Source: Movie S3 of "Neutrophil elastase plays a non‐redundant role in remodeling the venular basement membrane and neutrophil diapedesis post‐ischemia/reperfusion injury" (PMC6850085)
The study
The authors cut off and then restore blood flow in several mouse tissues (heart, kidney, mesentery, cremaster muscle) and compare wild-type mice with mice lacking neutrophil elastase (NE−/−), a protease carried by neutrophils, to ask what the enzyme does in the inflammatory response.

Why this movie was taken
It shows the mesentery model in living, anaesthetised mice. The superior mesenteric artery was clamped for 35 min and then released; post-capillary venules were filmed at 90 min of reperfusion. It is brightfield intravital microscopy: greyscale, with no fluorescent marker, so leukocytes are not distinguished by type. The file opens with a title card, and the last frame is labelled NE−/− (reperfusion 90 min). The caption says both WT and NE−/− mice are shown; they appear to be separate clips shown one after the other, but their order and any other clips are not confirmed. Frame interval, playback speed and scale are not given.

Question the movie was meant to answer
At 90 min of reperfusion, how do leukocytes behave in and around mesenteric venules, and does this differ between WT and NE−/− mice?

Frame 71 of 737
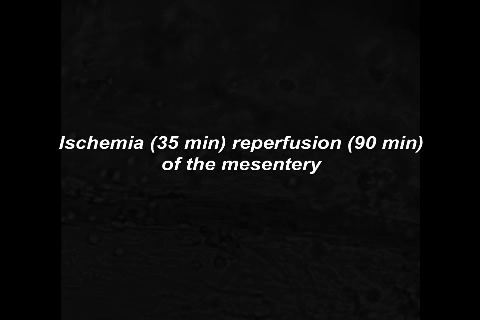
The system is a post-capillary venule in the mouse mesentery, a thin, transparent membrane in which a single endothelial layer with pericytes and basement membrane separates flowing blood from loose connective tissue. In resting venules most leukocytes are swept past. When endothelium is inflamed, work in many tissues shows that selectins make them roll, chemokines and integrins arrest them, and they then crawl, cross the wall and migrate through the matrix. Clamping the superior mesenteric artery starves this bed of oxygen, and restoring flow brings oxidant stress and endothelial activation that trigger this cascade. Neutrophils carry elastase in granules and can expose it at their surface; the experiment asks whether losing it changes any of these steps.

By 90 min of reperfusion, leukocyte recruitment probably is already under way: through the fading title card, a venule crosses the tissue with small rounded bodies clustered along its walls, and similar bodies lie outside it, consistent with adherent and emigrated leukocytes. Some could be resident cells such as mast cells, since nothing is labelled. This dim single view cannot show rolling, arrest or blood flow, and the genotype is not yet stated.

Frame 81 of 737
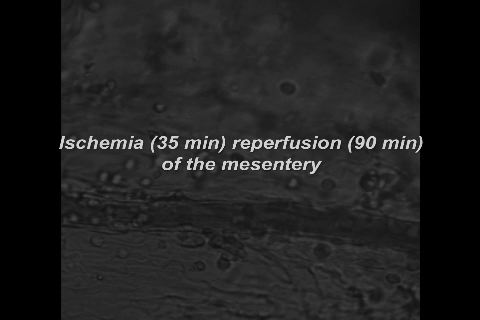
The leukocytes show no clear step of recruitment over this short interval; the clearing title fade simply makes the tissue easier to read. The venule is a darker band, probably because haemoglobin in its red cells absorbs light, but flow still cannot be judged. Rounded cells crowd one end of the visible segment, within or over the lumen and just beyond its wall, and another group abuts the opposite wall farther along. That refines my earlier description of clusters along the walls: the cells are patchy. Locally activated endothelium or permissive exit sites could produce this, though a projected view cannot separate adherent cells from those above or beneath the vessel.

Cells scattered through the fibrous matrix keep their spacing while shifting slightly together with the venule, so the tissue itself moved, probably with breathing or gut motion. This is not migration; crawling would change a cell's position relative to its neighbours.

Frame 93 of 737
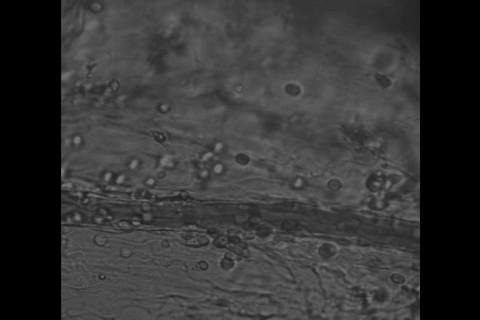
The perivascular tissue already holds many cells, so much of the recruitment this model provokes probably happened before filming. As the title clears, a loose group of small, bright, rounded cells becomes visible in the matrix a short distance from the venule. They were hidden by the lettering and did not just arrive. With the bright cells nearer the same wall, they form a patch beside the crowded stretch of vessel, which fits leukocytes that left there and moved outward, though no cell is seen crossing.

The extravascular cells that can be followed keep their spacing while drifting together with the wall, so crawling is not resolvable over these few frames. Within the venule outline, the small bodies at the crowded end change their pattern slightly, but none can be followed well enough to call it rolling or detachment. Larger, darker, smooth bodies may be another cell type, such as mast cells, or cells at another focal depth.

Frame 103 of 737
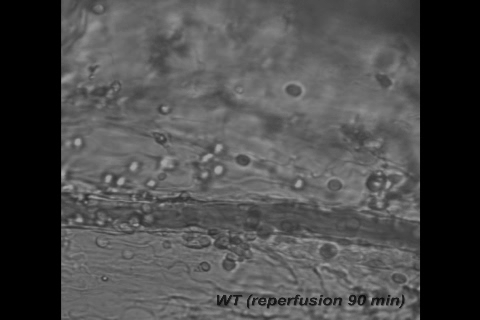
This tissue belongs to a wild-type mouse, as the label now confirms, so the cells gathered in and around the venule show recruitment with neutrophil elastase available. They set the baseline for the knockout, but one vessel cannot show which step needs the enzyme.

Some cells over the vessel appear held in place: two faint, rounded outlines farther along the lumen keep their position relative to the wall. That fits firm, probably integrin-mediated adhesion, although cells just above or below the venule would look the same. By contrast, the small bodies at the crowded end and the darker group mid-vessel change their arrangement slightly, perhaps through slow crawling or a small focus shift; no cell can be followed through a clear displacement.

Extravascular cells largely keep their neighbours. Those beside the crowded end drift a little more than those at the other end, so the membrane is probably deforming slightly. No transmigration is visible.

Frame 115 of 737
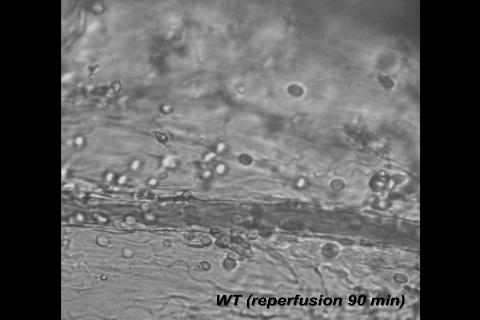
Some leukocytes in the wild-type venule now seem to be shifting along the wall, while those already in the tissue hold their places. At the crowded end, the extravascular cells and vessel wall drift slightly together, but one or two rounded cells over the lumen lag or move the other way, and a neighbour looks more elongated. Mid-vessel, a pale rounded outline has emerged beside the darker group. Slow intraluminal crawling, in which integrins grip and release as the cell searches for an exit site, could explain these changes. So could slow rolling or a focus shift, and identities are hard to keep in the crowd. The direction of flow is not clear enough to tell whether cells move with or against it.

Farther along, the paired outlines stay close together, still consistent with firm adhesion. The bright cells in the matrix keep their spacing, so interstitial migration is too slow to detect over this interval. No cell visibly crosses the wall.

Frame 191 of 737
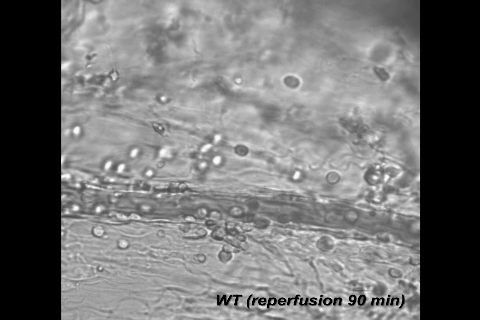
Leukocytes in the wild-type venule are travelling slowly along the endothelium, all in one direction, while neighbours hold their places. Relative to the wall, at least two cells at the crowded end move about two and a half of their own widths farther into the crowd. The pale outline beside the darker mid-vessel group moves about three widths the same way, with two more following, so several now line up opposite the tissue cluster. They are probably passing along this stretch rather than collecting on it, although a focus change makes them easier to see. Slow rolling, with adhesion bonds forming and breaking under shear, explains the shared direction simply. Integrin-dependent crawling is also possible, because flow direction and time scale are unreadable.

Other cells at the crowded end keep their places to within a small fraction of a width, as firm adhesion would allow, and bright bodies lie elongated against the wall. Farther along, one of the paired outlines holds while its partner shifts slowly toward mid-vessel, so their gap widens. The matrix cells keep their spacing as the whole membrane drifts, and no cell is seen to cross the wall.

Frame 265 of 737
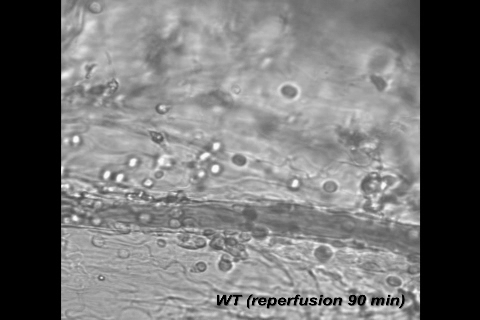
The row of wild-type leukocytes has moved on along the endothelium toward the crowded end, leaving the wall beside the perivascular cluster nearly clear. The leading cell advances gradually by about two and a half of its own widths, and a follower moves nearly as far. Another cell becomes distinct behind them midway through the interval, covers three to four widths and draws almost level with the leader. Cells on the same stretch therefore travel at different speeds, which would fit different numbers or lifetimes of adhesive bonds. Every cell I can follow moves the same way, favouring slow rolling in the flow, although directed crawling on integrins would look alike without a time scale.

Other rounded cells nearer the crowded end keep their places relative to the wall, so firmly held and mobile cells share one endothelium. Farther along, one of the paired outlines holds its position as the other is lost. Focus has changed, since nearby extravascular cells lost their bright centres, so that disappearance need not mean detachment.

The perivascular cluster and the bright matrix cells keep their arrangement as the membrane drifts. No cell is seen crossing the wall or advancing through the matrix.

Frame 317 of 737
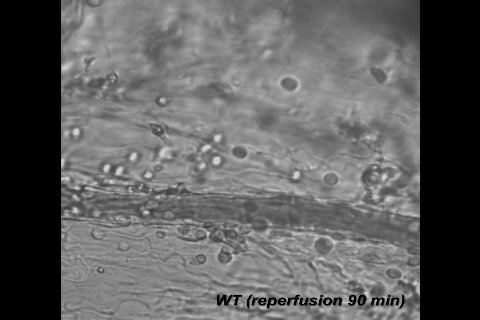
The travelling wild-type leukocytes are closing on a cell that has stayed held near the crowded end. The pair that left the wall beside the perivascular cluster advances by two to two and a half cell widths and reaches that cell, so held and mobile cells now lie together; a follower behind them advances by about one width. Early in the interval the movers skip forward together by up to a width while held cells do not shift. That probably marks a gap in the recording, since the focus changes at the same moment, rather than a burst of motion. All movement again has one direction, as slow rolling in flow would give, although crawling remains possible.

Farther along, the outline that remained from the earlier pair fades as the focus shifts near the end, yet a faint rim persists at the same place on the wall. Its attachment therefore appears stable, fitting firm, probably integrin-mediated adhesion. The pale cell beyond it also holds, and several cells deeper in the crowd keep their positions.

The matrix cells and perivascular cluster only drift with the membrane; no cell visibly crosses the wall.

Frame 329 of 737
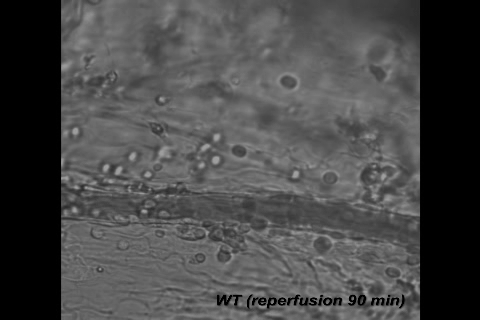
Wild-type leukocytes continue to move slowly on part of the endothelium while their neighbours hold. At the crowded end, the trailing outline shifts toward the crowd by a third to a half of its width, more than the small drift of the wall and matrix. The two rounded cells just ahead of it move little beyond that drift, so the gap between them narrows. The cells ahead lie against others that are held, which may slow them. A short, gradual step like this is far slower than free flow and fits slow rolling or crawling on integrins; one step cannot establish a rate.

Both pale outlines farther along stay in place, consistent with firm adhesion. The perivascular cluster and bright matrix cells keep their spacing, and no cell crosses the wall. The whole view is dimming as the clip begins to fade, so the darker lumen does not indicate more red cells or slower flow.

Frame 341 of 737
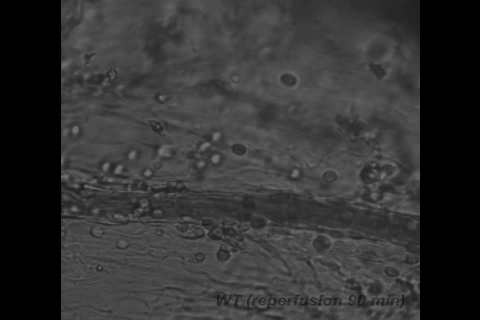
Several wild-type leukocytes continue to move along the endothelium in the same direction. At the crowded end, the trailing outline takes another gradual step toward the crowd, roughly half its width. The upper of the two rounded cells ahead, which barely moved over the previous interval, advances by a little less, while its bright-centred partner shifts less still. The two now lie closer together, and the trailing cell gains a little on both.

Nearby matrix cells and the wall shift only slightly, so tissue drift cannot explain this. Integrin-dependent crawling or slow rolling would fit. A shared direction could reflect shear or a common guidance cue, and shear is the simpler explanation because no mobile cell I can follow goes the other way; flow direction itself is still unreadable.

Bright cells deeper in the crowd and the pale cells farther along hold their places, so mobile and held cells still coexist. The perivascular cluster and matrix cells keep their spacing, and no cell crosses the wall before the wild-type clip fades further.

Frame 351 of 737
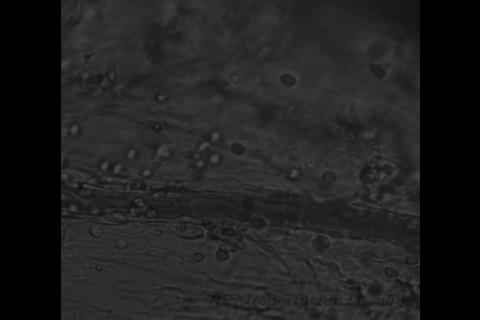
The wild-type venule is still what we are seeing: the same walls, perivascular cluster and matrix cells are all here, so the incoming NE−/− label belongs to the next clip and nothing here reports on the knockout.

At the crowded end, the leukocytes keep moving the same way, but unevenly. The trailing outline advances by roughly half its width, beyond the slight drift of wall and matrix. The two ahead, which lie among held cells, move less than half as far, so the gap closes further. Cells bunching behind slower or held neighbours could be obstructed by them or could be gaining more adhesive bonds. The steady one-way steps fit slow rolling in the flow, although directed crawling on integrins would look the same without a time scale.

Farther along the lumen, the pale outline that has held its place becomes hard to see as the clip fades but remains faintly where it was, so it is still probably firmly adherent. Extravascular cells keep their spacing, and none visibly crosses the wall.

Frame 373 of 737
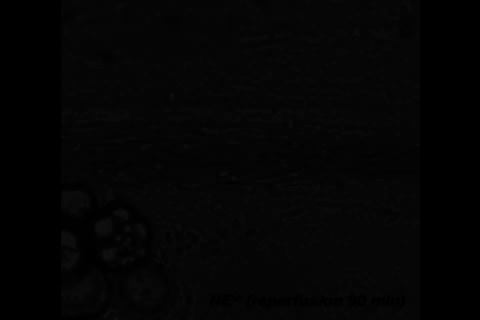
The tissue now belongs to a mouse lacking neutrophil elastase, as the label confirms, so the cells here are a new population and nothing continues from the wild-type venule. The wild-type clip ended without any leukocyte visibly crossing the wall.

A slightly darker band bounded by streaky lines crosses the membrane and is probably the new venule, with a few small bright bodies in or along it that could be adherent leukocytes. Large, rounded, strongly refractile cells to one side are most likely adipocytes: lipid bends light strongly, and fat commonly accompanies mesenteric vessels. Small dark bodies next to them could be emigrated leukocytes or resident cells.

The tissue is still too dim to count leukocytes or judge adhesion, crawling or flow. The apparent scarcity of cells around this vessel therefore cannot yet be read as an effect of losing elastase, and the neighbouring fat makes this a different local setting.

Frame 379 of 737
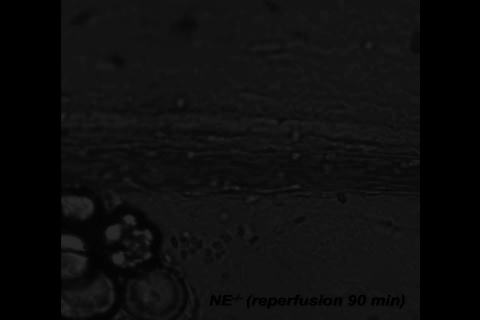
The knockout venule is carrying leukocytes as well, so losing elastase has not left this vessel free of attached cells. As the fade lifts, small bright rounded bodies appear along the dark band and near both of its edges. Several of them shift only as far as the adipocytes and vessel edge do. Staying in register with the tissue fits firm, probably integrin-mediated adhesion, but a few frames cannot exclude slow crawling, or cells lying above or beneath the vessel. Fine lengthwise streaks in the band change between views and may be streaming red cells, though flow direction is unreadable.

Outside, a dozen or so dark ovals near the fat keep their arrangement as the membrane drifts, so no migration is resolved. They could be emigrated leukocytes, resident cells or escaped red cells. The fat-cell identification is strengthened by one cell that seems to hold several refractile droplets. No cell visibly crosses the wall, and comparison with wild type remains premature.

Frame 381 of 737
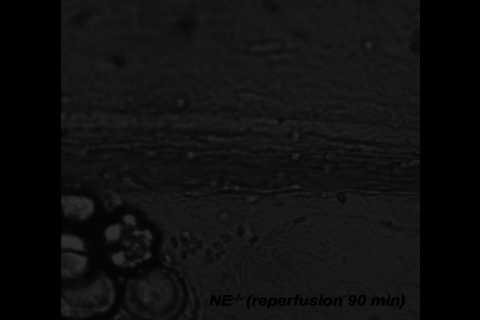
The knockout venule shows no resolvable step of recruitment over these two frames. The small bright bodies along the dark band and near its edges keep their places relative to the wall and adipocytes, so none of those I can follow is being carried off by the blood. That remains compatible with firm adhesion, which would mean that leukocytes lacking elastase can still hold onto endothelium. The interval is too short to exclude crawling or slow rolling, however, and some of these bodies may lie above or beneath the vessel.

The dark ovals beside the fat also keep their spacing, so they show no migration and their identity stays open. The faint lengthwise streaks are still too dim to tell flowing red cells from wall or connective-tissue fibres. No cell crosses the wall, and nothing here yet separates the knockout from wild type.

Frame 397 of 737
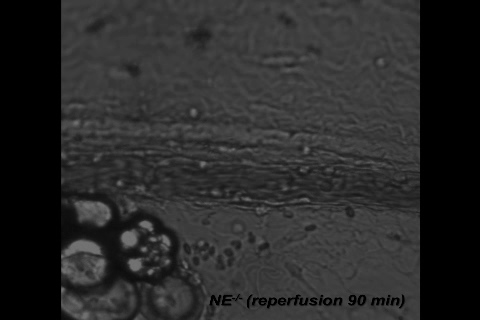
The knockout venule now resolves well enough to show both held and mobile leukocytes on its endothelium. Several small bright bodies along the wall, including two beside the fat, keep their places as the membrane shifts and turns slightly. This strengthens the earlier reading of firm adhesion, although some may lie above or beneath the vessel. By contrast, a bright cell near the fat-side wall, farther along the vessel, moves about one of its own widths toward the fat relative to the wall. A second cell in mid-lumen beyond it shifts by about half a width the same way. Slow rolling or integrin-dependent crawling would fit, so leukocytes lacking elastase can probably move along endothelium while attached to it.

The lumen is probably the darker band nearer the fat. Its fine streaks fit streaming red cells, with flow direction still unreadable. The paler fibrous strip alongside may be wall or connective tissue.

The dark ovals keep their spacing, so no interstitial migration is resolved. No cell visibly crosses the wall, and brightening alone reveals some cells.

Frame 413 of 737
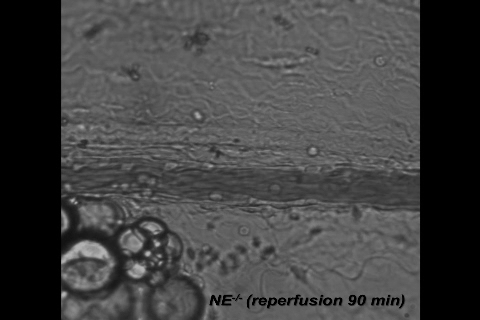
The knockout venule holds leukocytes on its endothelium, some fixed and others slowly displaced. Small bright cells along the fat-side wall keep their places relative to the wall, fitting firm adhesion without elastase. A rounded outline in mid-lumen moves about one and a half of its own widths toward the fat, and the bright cell nearer the fat-side wall follows the same direction by about half a width. One of the pale cells in the lumen beside the fat also shifts slightly that way. Slow rolling or integrin-dependent crawling would fit; the shared direction is what shear would produce.

The lumen is now clearly the dark, finely streaked band, consistent with haemoglobin in streaming red cells; flow direction remains unreadable. Some stationary bright bodies lie beyond the wall farther from the fat, so they need not be adherent and could be emigrated or resident cells.

Mid-interval, the focal plane changes, so newly distinct cells cannot be called arrivals. The dark ovals blur but keep their spacing, and no cell visibly crosses the wall.

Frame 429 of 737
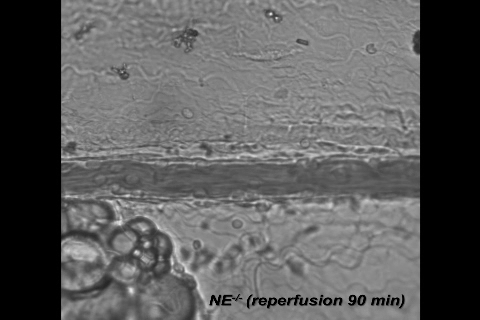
The knockout venule still carries both held and slowly moving leukocytes on one endothelium. Next to the fat, once the focus settles, rounded cells in and beside the lumen stay within a small fraction of a width of their places, fitting firm adhesion. The mid-lumen outline keeps travelling toward the fat by about one and a half of its widths, although focus turns it from bright-centred to a faint dark ring. The cell on the fat-side wall advances the same way by more than half a width. Slow rolling or integrin-dependent crawling would fit, so neither holding nor slow movement appears to require elastase, although their frequency and speed cannot be compared with wild type from this.

Outside, the rounded cells change from bright-centred to dark-rimmed but keep their spacing, so no interstitial migration is resolved. Elongated bodies now sharp along the wall away from the fat may be perivascular cells or emigrated leukocytes revealed by focus, not new arrivals. No cell visibly crosses the wall.

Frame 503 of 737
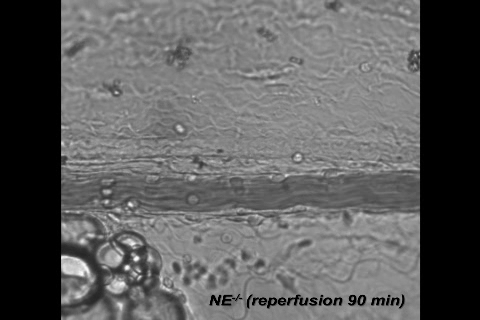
Several knockout leukocytes now make long, slow journeys along the endothelium, all in the same direction and at different speeds. The faint ring in mid-lumen travels about five of its own widths toward the fat and brightens again as focus returns. A cell on the fat-side wall covers about four widths before it merges with the cells beside the fat. A pale rounded cell already beside the fat shifts by about one and a half widths, and a pair near the opposite wall moves about two widths in the later part. This fits slow rolling or integrin-dependent crawling without elastase, and the differing speeds would follow from differing grip. One leukocyte at the fat-side wall stays in its place throughout, consistent with firm adhesion.

A strong focus shift late in the interval sharpens three bodies lined up across the vessel and several flattened cells along the wall away from the fat. They suggest more adherent cells than I could count before, but not necessarily new arrivals.

Outside, the dark ovals separate more clearly but keep their arrangement, so no interstitial migration is resolved, and no cell visibly crosses the wall.

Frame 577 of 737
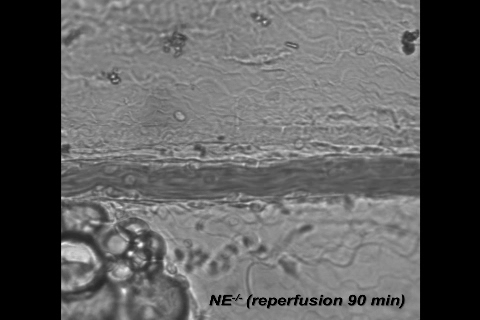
A knockout leukocyte makes the clearest journey yet along the endothelium, so slow movement on this venule does not require elastase. The rounded cell that came along mid-lumen travels about six of its own widths toward and alongside the fat. Its steps shrink from more than a width to about a third, while the blood around it streams as fine streaks. This fits slow rolling that is braking, probably as integrins add grip to selectin tethers; crawling is possible because the time scale is unknown, and it has not stopped.

A bright fat-side wall cell that had stayed put shifts by about two widths the same way before joining its neighbours. Of the three aligned cells, the middle one moves more than four widths and leaves the view past the fat, while the one by the fat-side wall holds. Midway, the faster movers skip ahead together, probably across a gap in the recording. A cell at the opposite wall creeps about one width, so speeds still differ widely.

Extravascular cells keep their spacing. Small dark bodies emerging beside the far wall sharpen with focus, so they are not evidence of exit, and no cell visibly crosses.

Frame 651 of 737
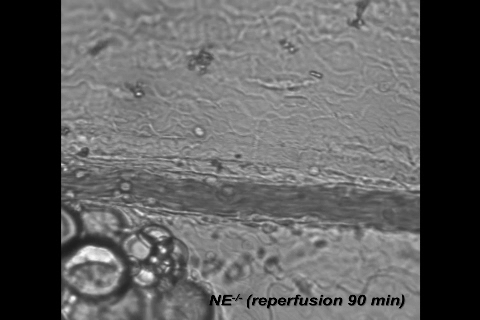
The knockout leukocyte that had been braking keeps moving beside the fat, now slowly and steadily, so its grip on endothelium lacking leukocyte elastase has tightened without producing arrest. Relative to the vessel wall it advances about two cell widths in its earlier direction, in small, even steps and without a visible stop. Slow rolling strengthened by integrins, or crawling, would fit, and red cells still stream past as fine streaks.

Other cells behave differently on the same endothelium. Two bright cells at the opposite wall shift little at first and then travel about three and a half widths in the same direction, outpacing the rounded cell. A cell at the fat-side wall moves about three widths and passes out of view, while others there and opposite stay fixed. A focus change reveals many bright, partly flattened bodies along the opposite wall, suggesting a larger adherent population than I could see before, not a sudden arrival.

Outside, the dark ovals sharpen into fairly uniform separate bodies, making escaped red cells more plausible, but resident cells remain possible. They keep their spacing as the membrane drifts and tilts, and no cell visibly crosses the wall.

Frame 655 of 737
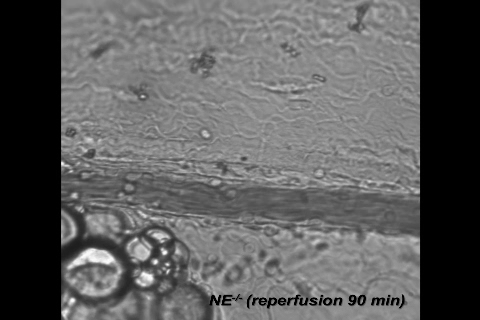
The knockout leukocytes show no clear step along the endothelium in this short interval. The rounded cell near the fat shifts by no more than a fifth of its width relative to the wall, as its slow travel over the previous interval would predict. It therefore could still be moving. The pale cells farther along and several at both walls also stay nearly in place. They are not being swept off by the streaming blood, so they remain attached without elastase, but so few views cannot separate firm integrin adhesion from very slow rolling or crawling.

The fat barely follows the tissue shift, while the matrix beyond the far wall moves more, so the membrane is shearing slightly, probably with breathing or gut motion. The nearby wall is therefore a better reference for cell movement than the fat.

A pale, elongated outline becomes visible near the far wall, opposite the rounded cell. A similar body was visible there shortly before this interval, so focus probably reveals it again; it need not be a new arrival. No cell visibly crosses the wall.

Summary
Ischemia and reperfusion activate the venular endothelium. In other work, selectins then let leukocytes roll, integrins arrest them, and they crawl, cross the wall and enter the matrix. No clock is shown, so times here are frame numbers.

The wild-type venule (readable by frame 81, labelled by 103) already had many rounded cells outside it: a bright group in the matrix and a cluster against the opposite wall. Inside, held and mobile cells shared one endothelium. From 115 to 351 a succession of cells travelled the same way toward the crowded end, one by about nine of its own widths. They passed the perivascular cluster and bunched up behind a held cell. An outline farther along held its place throughout.

The knockout venule (373 onward) streamed with red cells and also carried held and mobile leukocytes, again moving one way. One cell, faint in places, can be followed from 397 to 655 over about 17 widths; it braked beside the fat after 503 but did not visibly stop. In both clips extravascular cells drifted only with the membrane, and none visibly crossed the wall. After 657 the image is a held still.

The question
The movie answers partly. At 90 min, leukocytes adhere and move slowly along the endothelium in both genotypes (wild type 115–351; knockout 381–655), so neither behaviour requires elastase. The visible difference lies outside: the wild-type tissue holds many bright, rounded cells and a perivascular cluster (191), whereas the knockout has only a few comparable cells plus dark ovals of uncertain identity (413, 655). That would fit less emigration without elastase, with adhesion retained. In cultured endothelium, elastase lowers the junction protein VE-cadherin, and inhibiting it reduces monocyte transmigration (PMC9332277), so such an effect is plausible. But exit was never seen, focus changes alter counts, cell types are unlabelled, and each clip shows one venule in a different setting, so the movie illustrates this difference without establishing it.

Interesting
1. Wild-type extravascular cells are patchy, while luminal cells pass the cluster without visibly leaving there (115–265). Preferred exit sites used before filming could explain the patches. I am confident of the patchiness and unsure of its cause. Labelling neutrophils, pericytes and basement membrane and filming from early reperfusion would show whether successive cells exit there.

2. All mobile cells I could follow in each clip move the same way, at speeds that differ severalfold, and the knockout cell slows gradually (503–655). I am confident of the movement and think slow rolling in the flow more likely than crawling, but flow direction and time base are unreadable. Mouse cremaster rolling runs at tens of µm/s, whereas crawling is measured in µm/min (PMC5666844), so a known frame rate and scale would largely settle it. Blocking Mac-1 or LFA-1, with matched wild-type tracks, would test the grip and whether elastase affects it.

3. The dark, fairly uniform ovals beside the knockout fat (413, 651) might be escaped red cells, indicating a small haemorrhage, or resident cells. I am unsure, and genotype need not be involved. Red-cell (Ter119), neutrophil and mast-cell markers, plus a plasma tracer for leak, in fat-bearing and fat-free regions of both genotypes and sham controls, would decide.

